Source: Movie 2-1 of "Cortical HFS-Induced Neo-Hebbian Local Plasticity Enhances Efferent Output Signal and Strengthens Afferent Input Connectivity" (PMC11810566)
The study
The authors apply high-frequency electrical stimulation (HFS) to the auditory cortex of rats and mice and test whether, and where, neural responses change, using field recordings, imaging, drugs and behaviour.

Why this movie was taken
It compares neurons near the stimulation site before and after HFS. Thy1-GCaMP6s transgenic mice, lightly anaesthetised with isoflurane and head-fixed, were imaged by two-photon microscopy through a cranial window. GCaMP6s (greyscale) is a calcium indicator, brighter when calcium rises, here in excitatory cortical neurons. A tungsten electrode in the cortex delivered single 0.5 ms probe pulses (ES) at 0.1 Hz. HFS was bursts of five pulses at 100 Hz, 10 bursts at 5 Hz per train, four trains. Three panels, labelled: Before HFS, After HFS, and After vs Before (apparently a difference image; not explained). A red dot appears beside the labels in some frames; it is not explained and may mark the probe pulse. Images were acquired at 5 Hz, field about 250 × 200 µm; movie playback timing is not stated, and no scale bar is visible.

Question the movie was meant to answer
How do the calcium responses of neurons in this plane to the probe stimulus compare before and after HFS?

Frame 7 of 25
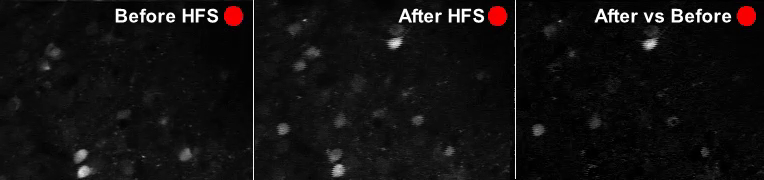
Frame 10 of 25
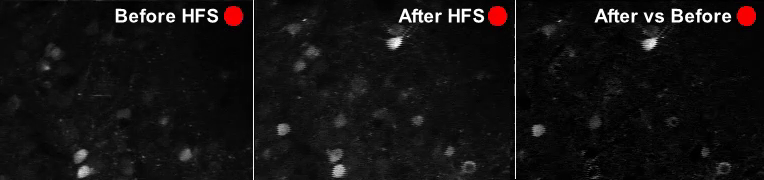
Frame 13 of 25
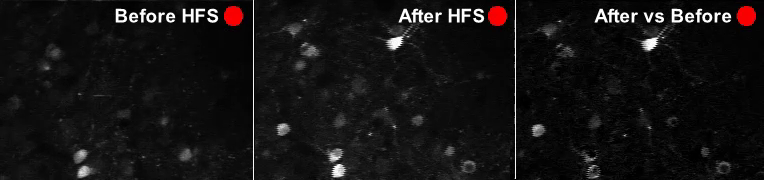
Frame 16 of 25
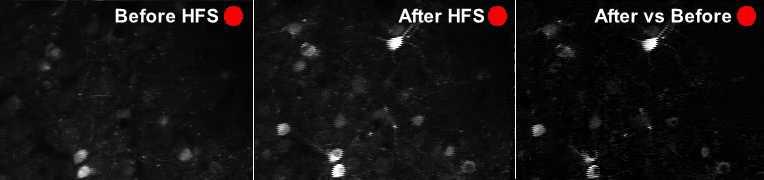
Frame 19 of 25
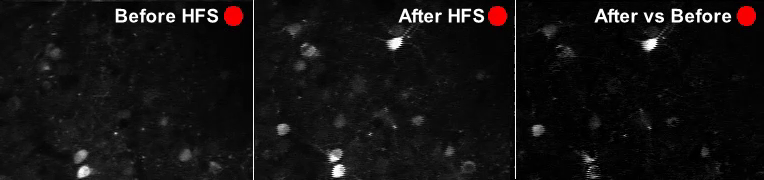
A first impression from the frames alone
A neuropil event of similar size starts with the dot after HFS but about 1.6 s later before HFS. Seen: after HFS, neuropil starts rising at frame 6, when the dot appears. Before HFS it stays flat until frame 14, then reaches a similar peak (roughly 18% above displayed rest). Known: calcium waves under isoflurane can be all-or-none and can be spontaneous or triggered. Inference: HFS may change the probability or latency of triggering a stereotyped population event rather than its size. If the movie is a trial average, the late rise before HFS would be a true delayed response rather than a chance wave. Two unrelated spontaneous waves remain possible.

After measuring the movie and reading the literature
Similar background calcium rise, later before high-frequency stimulation
In one movie from one mouse, a calcium rise of roughly similar size crosses the whole field once in each panel, starting with the stimulus mark after high-frequency stimulation but about eight frames later before it, and whether the stimulation caused that difference cannot be told from one event each.

First, the limit: whether high-frequency stimulation (HFS) changed the timing cannot be tested here. That needs many probe trials, probe-free gaps, field recording, sham HFS and matched current; this movie offers one event per panel.

What is seen is solid. Between cell bodies lies neuropil, axons and dendrites whose pooled calcium follows local network activity. After HFS it rises in the frame where the red dot appears (6) and peaks at frame 11. Before HFS it stays within 2% of rest until frame 13, steps up at 14 and peaks at 18. None of 48 blocks starts before frame 14 in Before; the median delay is 8 frames, or 1.6 s if the movie keeps the 5 Hz rate. Timing holds away from all bright regions, and the picture does not drift. Peaks are near, 21% and 18%, though block by block After is larger.

The events are not copies. Peak size across blocks correlates only 0.20. Of 47 regions, 20 rise in After and 9 in Before; 4 do both, as chance predicts (3.8). Those 4 start 6-8 frames later in Before. Four regions in Before also brighten early, well ahead of the field-wide rise.

The best account, by inference, is an evoked population event after HFS and a spontaneous or loosely linked one before it. Under isoflurane, near all-or-none calcium waves can be evoked or spontaneous (PMC5658067), and neuropil tracks such states (PMC9950142). Two results cut against it. The 0.5% dose left activity sparse elsewhere (PMC4830828), although chlorprothixene was added here. A refractory reason for the missing early response (PMC9722264) found no support: resting slopes do not differ, and 18 of 31 regions fade.

A general HFS-induced latency change is unlikely on the paper's own plots. Fig. 2C shows prompt responses before HFS in one neuron, and the Before responses visible in Fig. 2E start near 0.7 s, as in After. Probe current was ramped and each panel's current is not given, so stimulus strength stays a live rival.

The paper text I searched does not report neuropil or latency, but its Discussion suggests HFS may favour self-sustained Up states. Extended Data Fig. 2-1 was not available. What is left as new is small: a description of one early and one late event. A practical caution follows: the difference panel best fits synchronous subtraction, so it mixes when an event happens with how large it is.

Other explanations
1. HFS shortened the latency or raised the triggering probability of a stereotyped event (first reader), about 12%. For: similar size; the 4 shared regions keep roughly the delay (6-8 frames). Against: 1 event per panel; shared regions at chance, block pattern r = 0.20; Fig. 2C shows Before trials of one neuron all rising at the pulse; in Fig. 2E the Before responses visible start near 0.7 s, like After.
2. Prompt local potentiation (authors' reading) plus an unrelated Before wave, about 18%; overlaps with the best explanation. For: more regions rise in After even in matched windows (20 vs 9 of 47; 8 vs 2 of 31). Against: with relative change the gap narrows (37 vs 30 regions above 20%); some After cells are barely visible in Before at rest, so plane or resting calcium may differ.
3. Different probe currents, about 10%. Methods describe a 10-160 µA ramp in 15 µA steps and do not give each panel's current. Not testable here.
4. Clip-alignment error (Before clip shifted 8 frames), about 5%. For: a shift would align onsets. Against: two neurites start at frame 9 in Before and 8-10 in After with no shift. Not excluded: the subtraction only shows what was done with the clips.
5. Motion, bleaching, dot colour or out-of-focus somata as cause of the timing: rejected.

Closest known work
Nearest: PMC5658067 (opened), isoflurane rats: all-or-none calcium waves, evoked at about 143 ms in 72% of stimuli, refractory, evoked and spontaneous indistinguishable. Same: wave-like event of similar size, evoked or spontaneous. Differs: forepaw stimulus, fibre recording, no HFS.
PMC9722264 (opened): mouse slow-wave state; response depends on a ~2 s refractory period. Differs: sensory stimulus, 1.2-1.8% isoflurane, no HFS.
PMC9950142 (opened): Thy1-GCaMP6f L2/3 neuropil tracks LFP Up/Down states under isoflurane. No stimulation.
PMC4830828 (opened): 0.5% isoflurane gives sparse, desynchronised activity; counts against a slow-wave state here.
PMC11002944 (opened): Thy1-GCaMP6s soma and neuropil responses to intracortical stimulation trains; no before/after HFS.
PMC11810566 (source, opened): suggests HFS favours Up states; does not measure timing.
Left as new: only the description of one early and one late neuropil event around HFS. No paper on HFS-shortened wave latency appeared in 9 searches, which cover titles and abstracts of open papers only.

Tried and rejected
Drift, dot colour bleed and out-of-focus somata as causes of the timing: rejected. Small same-time neuropil response hidden in Before: not found (-0.05; the same fit recovers 0.87 at +8 frames). Identical event merely delayed: not supported (4 of 47 shared, 3.8 expected; block r = 0.20). Refractory tail of an earlier event explaining the Before failure: not supported (p = 0.53; 18 of 31 regions fading). Shifted subtraction in the third panel: lag 0 fits best by a small margin. Single trial versus average: noise autocorrelation did not settle it. A check failed and was redone; a check returned nothing; a check could not open Extended Data Fig. 2-1.

